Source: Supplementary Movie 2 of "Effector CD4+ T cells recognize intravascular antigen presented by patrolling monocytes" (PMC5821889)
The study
The authors use intravital multiphoton microscopy of the kidney in living, anaesthetised mice to study how CD4+ T cells and other immune cells behave inside the capillaries of the glomerulus, the filtering unit of the kidney.

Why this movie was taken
It is part of the baseline description, without inflammation. OVA-specific CD4+ T cells from OT-II mice were activated in vitro to a Th1 effector phenotype, labelled with the dye CFSE (green) and injected intravenously into an untreated C57BL/6 mouse. Blue is Qtracker 655, which labels the vasculature. Single panel showing a glomerulus; no structures are labelled in the frames. The methods describe most experiments as using previously hydronephrotic kidneys, with z-stacks about 150 µm deep (6 µm steps) every 30 s; these settings are not stated for this movie specifically. The printed clock (min:s) runs from 0:00 to about 27:00; stated duration 27.5 min. Scale bar 10 µm.

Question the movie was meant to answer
How does an activated effector CD4+ T cell behave in the capillaries of an uninflamed glomerulus over time?

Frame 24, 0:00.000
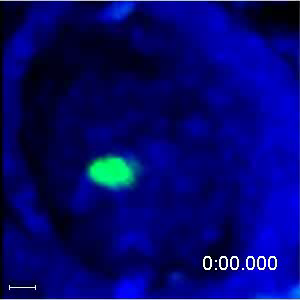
The glomerulus is a tuft of looping capillaries that filters plasma across fenestrated endothelium, basement membrane and podocytes into Bowman's space. Here the tuft is the rounded body, about 70–80 µm across, and the dark rim along one side is probably Bowman's space, which should hold little of the vascular label because Qtracker particles are too large to filter. Qtracker shows only as faint patches within the tuft, so individual capillary loops can't be traced, and some of the stronger signal outside may be tubular autofluorescence.

One CFSE-labelled Th1 effector T cell is already inside the tuft, probably in a capillary toward its periphery. The cell is oval, roughly 17 by 12 µm, large even for an activated blast, though saturated signal probably inflates it. A dim extension on its inner side could be a trailing or leading process, or out-of-focus cell body. Glomerular capillaries are only several micrometres wide, so a cell this size probably fits snugly and touches endothelium on several sides.

Free-flowing cells cross a glomerulus within seconds, so the experiment asks whether an effector cell without inflammation or known antigen here is swept away, stays arrested, or crawls. One frame shows presence, not yet retention or movement.

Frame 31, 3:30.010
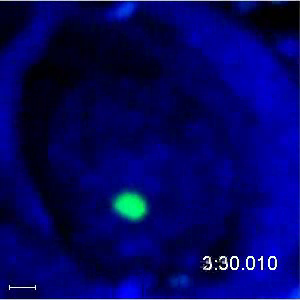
The T cell crawls through the tuft and then stops, so it is retained here without being fixed in place. By 0:30 it has pushed a narrow process from a body that has barely moved; by 1:00 the front briefly forks, and by 1:30 the cell is a single column about 20 µm long and 7–8 µm wide. The body follows and the rear retracts, leaving the cell compact by 2:30 and almost stationary through 3:30. It has travelled about 14 µm, roughly 6 µm/min while moving, far too slow for free flow and well beyond the slight tissue drift.

Protrusion before body movement suggests actin-driven amoeboid crawling, gripped by endothelial adhesion or simply by the tight capillary walls, though flow could assist. The fork may be the cell probing a capillary branch, with one arm withdrawn, but no vessel walls are resolved.

The cell now measures about 12 by 10 µm, so its earlier large outline probably reflected spreading or orientation as well as saturation.

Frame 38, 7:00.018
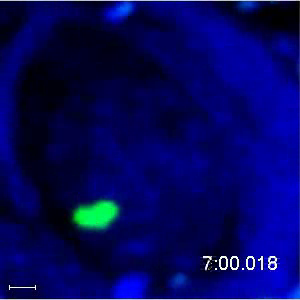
The T cell ends its pause and crawls again, so the stop was temporary. At 4:00 its outline turns irregular while the body hardly moves. By 4:30 it has stretched to about 16 µm with a slight waist, and by 5:30 the body has shifted forward, leaving a faint tail. This repeats the extend-then-retract sequence and favours active crawling over passive drift, though flow could still help.

At 5:30 the cell is smaller and dimmer, then bright and full-sized by 6:00. It probably dipped partly out of the imaged depth, as a winding capillary would allow; lost dye would not recover this way.

The cell then slows and elongates again by 7:00, now bilobed, perhaps bending around a capillary curve or squeezing at a narrowing. Its net shift is about 13 µm toward the tuft margin, at roughly 4–5 µm/min along the path. The front lies near the presumed Bowman's space, but nothing shows it leaving the capillary.

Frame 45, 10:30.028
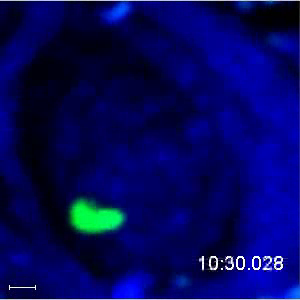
The T cell stops advancing for a second time but keeps reshaping, so it is held in place while its cytoskeleton stays active. Its centre shifts only a micrometre or two in 3.5 min, little more than the tissue drift. By 7:30 the cell has folded into a crescent, with a slender arm at the tuft margin and a bulkier arm toward the interior. The two arms are nearly equal from 8:00 to 8:30. By 10:30 the outer arm is the thicker one and the inner arm tapers, leaving the cell about 21 µm from end to end.

The persistent notch favours a cell bent around a capillary turn or straddling a fork over the simple narrowing I suggested earlier. At a fork, protrusions in two branches could compete and stall the cell, and the shift in bulk may mean the outer one is winning. Adhesion probably anchors it. The outer arm turns along the tuft edge rather than entering the presumed Bowman's space, consistent with the cell remaining intravascular.

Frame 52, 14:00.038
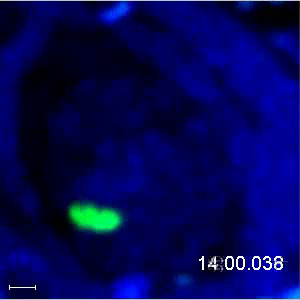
The T cell stays arrested at the same spot, now for about seven minutes, while its body keeps shifting back and forth between its two arms. Its centre has no net displacement, so the adhesion or confinement holding it persists while the cytoskeleton remains active. The outer arm shrinks by 11:00, and by 11:30 the cell is a compact oval with its notch almost filled. The notch then returns, with a slender outer arm and most of the bulk inward at 12:30–13:00. Bulk swings outward by 13:30, and by 14:00 the lobes are nearly equal in a cell about 20 µm long.

My suggestion that the outer arm was winning now looks wrong, since neither arm has pulled the cell forward. The notch reforms in nearly the same place, which favours a fixed capillary bend or fork, though no wall is resolved. Unresolved competition between two fronts could explain the stall; some of the apparent shift may be an arm tilting in depth. The cell still shows no sign of detaching or entering the presumed Bowman's space.

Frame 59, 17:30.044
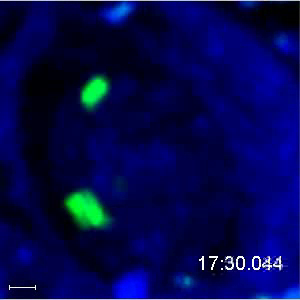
More CFSE-labelled T cells pass through the tuft, one briefly visible at 16:00 and one appearing at 17:30, so effector cells keep reaching this uninflamed glomerulus. At 16:00 a bright round cell about 8 µm across lies some 19 µm from the first cell, and a smaller, dimmer knob touches the first cell's notch. Neither is present 30 s earlier or later, so the round cell was probably carried past by blood. The knob could be the same passing cell caught twice while a depth stack was collected, another cell, or a short-lived protrusion. The 17:30 cell is a compact column, about 12 by 7–8 µm and 44 µm from the first cell, with nothing there 30 s before. Flow probably delivered it too, or it moved in from another depth; one frame cannot show whether it has stopped. None of these looks like a daughter cell, since the first cell remains whole.

The first cell stays at its site until 17:00, then begins to move. From 15:30 its outer lobe thickens while the inner arm tapers, and by 17:30 the notch has opened into a broad oblong about 17 µm long, shifted some 4–5 µm outward. This may be the two-front stall resolving, or another swing like those before. Paired bright bands at 17:30 could reflect folding, depth or an overlapping cell.

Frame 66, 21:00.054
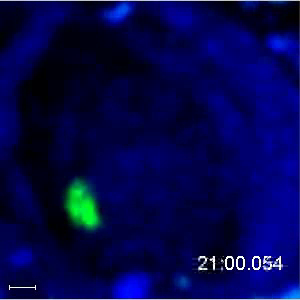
The T cell crawls to a new site along the tuft margin and is arrested again there, so its hold at the first site, about ten minutes long, was reversible. By 18:00 its broad oblong has contracted to a wedge, and its centre lies about 9 µm from where it was at 17:00. Its former inner arm has been withdrawn, as a retracting rear would be. It then becomes a crescent by 18:30, lengthens to about 20 µm by 19:30, thins at 20:30 and thickens again by 21:00, while its centre moves only some 2–3 µm.

The move supports the idea that one front won and the two-front stall resolved. A notch returns, now facing the tuft interior and some 5 µm from the old one. Both hollows face roughly the same small region, so the cell may have slid around one curved capillary, although a second bend or a cell that simply tends to curl would look similar.

The cell that appeared at 17:30 is gone by 18:00, so it stayed in view for less than a minute. Blood flow probably carried it onward, although it could have slipped out of the imaged depth. Arrival in a glomerular capillary therefore doesn't guarantee retention, even for cells from the same Th1 preparation; perhaps adhesion or local vessel geometry decides.

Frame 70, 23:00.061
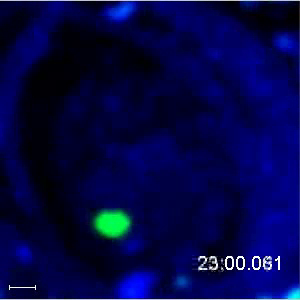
The T cell leaves its second resting place after about three minutes and crawls back the way it came, so it can reverse as well as restart. By 21:30 its bulk has shifted into the end pointing back along the tuft margin, with a small knob left at the rear, and it again covers the site of its ten-minute arrest. By 22:00 the body has gone beyond it, trailing a faint tail. The centre moves about 10 µm in that minute, similar to its outward dash at 17:00–18:00, before slowing sharply; only the tail is still drawing in at 22:30. By 23:00 the cell is a compact oval of about 13 by 10 µm, some 12 µm from where it was at 21:00 and about 6 µm past the ten-minute site.

Passing that site without stopping suggests that the place alone does not trap the cell; its own polarity or adhesion must matter too. Flow may have helped, but a freed cell should have been swept away within seconds. The cell moves along the tuft and slightly inward, away from the presumed Bowman's space, so it is probably still intravascular. The sequence resembles its first crawls: extension, rear retraction, then a rounded pause.

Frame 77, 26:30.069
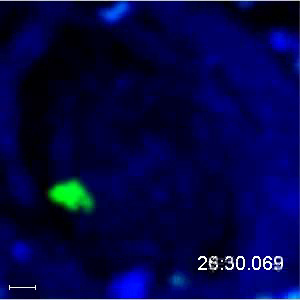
The T cell ends its pause and reverses once more, crawling back over its earlier route toward the tuft margin. At 23:30 faint processes appear on opposite sides, as if it were testing two directions, and the outer one has withdrawn by 24:00. The body meanwhile creeps about 4 µm outward by 24:30, and at 25:00 it lies over its ten-minute arrest site again. By 25:30 it is a dumbbell about 19 µm long. By 26:00 it is a column some 7 µm wide, and by 26:30 its bulk has moved forward, leaving a short rear lobe. Its centre covers about 10 µm in that last minute, passing close to its second resting place.

The narrow column probably reflects squeezing through a capillary segment, though part of the cell could lie out of focus. Shuttling both ways over nearly the same ground is hard to explain by steady flow alone, so the cell is probably propelling itself, perhaps for part of the time against the current. Neighbouring capillaries overlapping in projection, or changing flow, remain possible.

Its front again borders the presumed Bowman's space, without visible exit. Without inflammation, this cell has alternated between crawling and arrest for 26.5 minutes.

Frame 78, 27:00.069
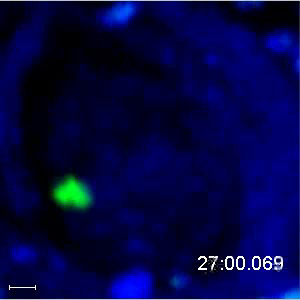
The T cell stops advancing and gathers itself up, probably completing another crawl cycle, although one 30 s interval cannot show how long it will pause. The dim rear lobe has merged into the body, shortening the cell by about 3 µm. Its centre moves no more than the roughly 1 µm tissue drift, so this is mainly rear retraction and rounding rather than travel. A blunt peak along the tuft margin could be a new protrusion, but it may only be the former shoulder of the body. The front has not advanced into the presumed Bowman's space, which still fits an intravascular position.

Over 27 minutes, this effector cell has stayed in an uninflamed glomerulus, repeatedly crawling, stalling and turning back, which is compatible with surveillance of the endothelium. OVA is not expected in this untreated mouse, so cognate antigen probably isn't what holds it; adhesion and tight capillary geometry are likelier. The brief appearances of other labelled cells at 16:00 and 17:30 show that such retention may not be universal.

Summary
Glomerular capillaries carry plasma at filtration pressure through tight, branching loops, so blood-borne leukocytes normally pass in seconds unless endothelial contact or narrow geometry holds them. Here one CFSE-labelled Th1 effector CD4+ T cell remained in the tuft from 0:00 to 27:00. It crawled at about 6 µm/min from 0:30, extending a front before its body followed and its rear retracted, then paused at 2:30–3:30. It crawled again toward the tuft margin until about 7:00, then stayed at one site for ten minutes, notched or two-armed for much of that time, shifting bulk between its arms, probably around a capillary bend or fork. At 17:00–18:00 it moved about 9 µm along the margin and stopped again until 21:00. It then went back over its first site at about 10 µm/min, rounded up just beyond it by 23:00, returned outward by 26:30 and stopped at 27:00. Actin-driven crawling with endothelial adhesion probably explains this, but neither was labelled. Other labelled cells appeared only in single frames: a round one at 16:00, with a smaller knob beside the retained cell, and another at 17:30.

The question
An activated effector CD4+ T cell can be retained in an uninflamed glomerulus for at least 27 minutes, alternating between crawling and arrest, and arrest is reversible. Crawling shows at 0:30–2:30, 4:00–7:00, 17:00–18:00, 21:00–22:00 and 25:30–26:30, with slower creeping before the last; the longest arrest runs from 7:00 to 17:00 and a second from 18:00 to 21:00. The cell never visibly left the tuft for the presumed Bowman's space.

The movie answers the question partly. It is clear for this cell, but the others stayed less than a minute each, so typical behaviour cannot be judged. In the companion movie of endogenous CD4+ T cells, most visits are also short. Faint Qtracker signal leaves capillary walls unresolved, so intravascular position is inferred. Arrival and departure of the retained cell were not filmed.

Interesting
1. The cell held a recurring notch at nearly one place for about ten minutes while bulk swung between two arms, then later passed the same site without stopping. Competing fronts at a capillary fork could stall it, with release when one wins. Moderate confidence: the shape is clear, the fork is not. Bright plasma dextran or labelled endothelium, with LifeAct in the T cell and finer z-steps, would test this.

2. The cell travelled over 60 µm yet ended about 17 µm from its start, and after 17:00 it shuttled out, back and out again over nearly the same ground. Steady flow alone is unlikely to do this. Patrolling monocytes in kidney microvessels crawl largely regardless of flow direction (PMC5742122), and this T cell may do likewise. Confidence is high for the reversals in projection, low for upstream crawling. Tracking in 3D with red-cell flow direction would test it. Blocking β2 and α4 integrins together would test adhesion, since in uninflamed glomeruli blocking either alone did not reduce patrolling monocyte numbers (PMC5742122).

3. Cells from one preparation had very different dwell times. Adhesion-molecule levels or vessel geometry might decide retention. Low confidence, since the brief visitors may have left the imaged depth. Dwell times for many cells, co-injecting integrin-deficient and control cells, would test it.

